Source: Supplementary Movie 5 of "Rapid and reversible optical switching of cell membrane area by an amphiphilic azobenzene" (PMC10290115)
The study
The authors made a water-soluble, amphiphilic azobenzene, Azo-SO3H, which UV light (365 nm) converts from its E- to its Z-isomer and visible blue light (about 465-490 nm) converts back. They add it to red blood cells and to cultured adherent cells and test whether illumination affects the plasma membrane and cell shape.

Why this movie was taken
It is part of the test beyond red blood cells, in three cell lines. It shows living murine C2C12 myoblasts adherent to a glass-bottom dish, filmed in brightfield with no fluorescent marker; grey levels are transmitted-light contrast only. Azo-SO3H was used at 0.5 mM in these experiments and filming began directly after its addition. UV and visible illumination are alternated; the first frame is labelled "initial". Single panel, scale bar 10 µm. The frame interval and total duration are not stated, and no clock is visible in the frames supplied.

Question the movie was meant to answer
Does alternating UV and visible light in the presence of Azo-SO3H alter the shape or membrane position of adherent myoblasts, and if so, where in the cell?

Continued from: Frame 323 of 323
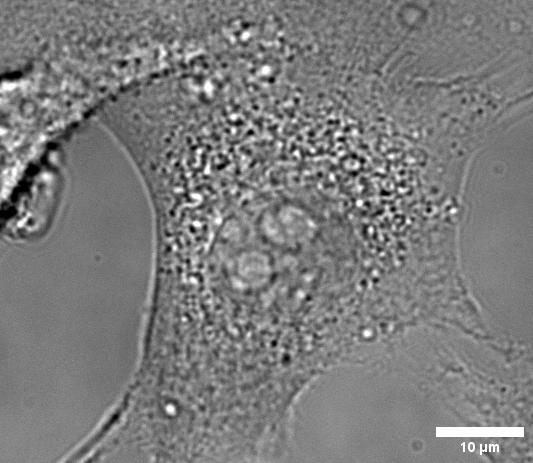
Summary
This spread C2C12 myoblast pulls its margins inward in each of five UV exposures and lets them out again in visible light. The steps are only about 0.05–0.2 µm, too small to see by eye in single frames. Labels run ahead of the response: inward steps come near frames 25, 75, 125, 175 and 223, each with a faint background rise that probably marks UV, and outward steps come as the field brightens near 47, 98, 148, 197 and 246. The first retraction is the largest (0.12–0.2 µm beside the neighbour, up to 0.15 µm opposite) and partly relaxes; later ones settle at about 0.05–0.1 µm. Granules on both sides of the nucleus converge with the edges, while the nucleus moves only 0.01–0.03 µm. Relaxed margins persist when visible light goes off (64–74, 268–323), and most of the retraction persists for a few dark frames (94–97, 189–195). The neighbour responds too. The cell does not round, swell or detach. The frame interval is unknown, so no rates can be given.

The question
The movie answers yes, within limits. Alternating light reversibly shifts the membrane position, most at the concave free borders flanking the nucleus and in the nearby peripheral cytoplasm, and weakly (about 0.02–0.04 µm) along the edge facing the lower gap. Opposite sides converge and focus is unchanged, so drift or refocusing does not explain it. The same inward and outward steps occur at the marked free edge in the paper's AB1167 movie. Persistence in the dark and reversal by visible light favour E/Z switching of Azo-SO3H over lamp heating, but none of the three cell-line movies is shown as a compound-free or light-only control, so a direct effect of light is not excluded. Vertical movement could be missed.

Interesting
UV retracts these edges, whereas UV expands vesicle membranes that contain an azobenzene lipid, and blue light reverses it (PMC10625111). The direction of retraction is clear; its cause is not. Z-isomer may leave the outer leaflet and raise membrane tension, or disturb the membrane enough to trigger myosin contraction. Tension-probe or tether measurements, calcium imaging and myosin inhibition, each with and without Azo-SO3H, would separate these.

The first contraction exceeds later ones and partly relaxes under UV. Cortex or adhesions may yield once, or membrane reserves may adapt; caveolae buffer tension in human myotubes (PMC6488599). I am confident of the decline in this cell, but it is a single cell. Varying UV dose, with labelled adhesions and caveolae, would test it.

Granules repeatedly regroup next to the far free border without deforming it (frames 100, 165, 245, 323). They may use tracks ending at an adhesion-rich cortex. The regrouping is clear, its cause is not; labelled lysosomes and microtubules, with and without nocodazole, would test it. Some apparent jumps coincide with recording pauses (64, 163, 189, 316–318) and should not be read as transport.

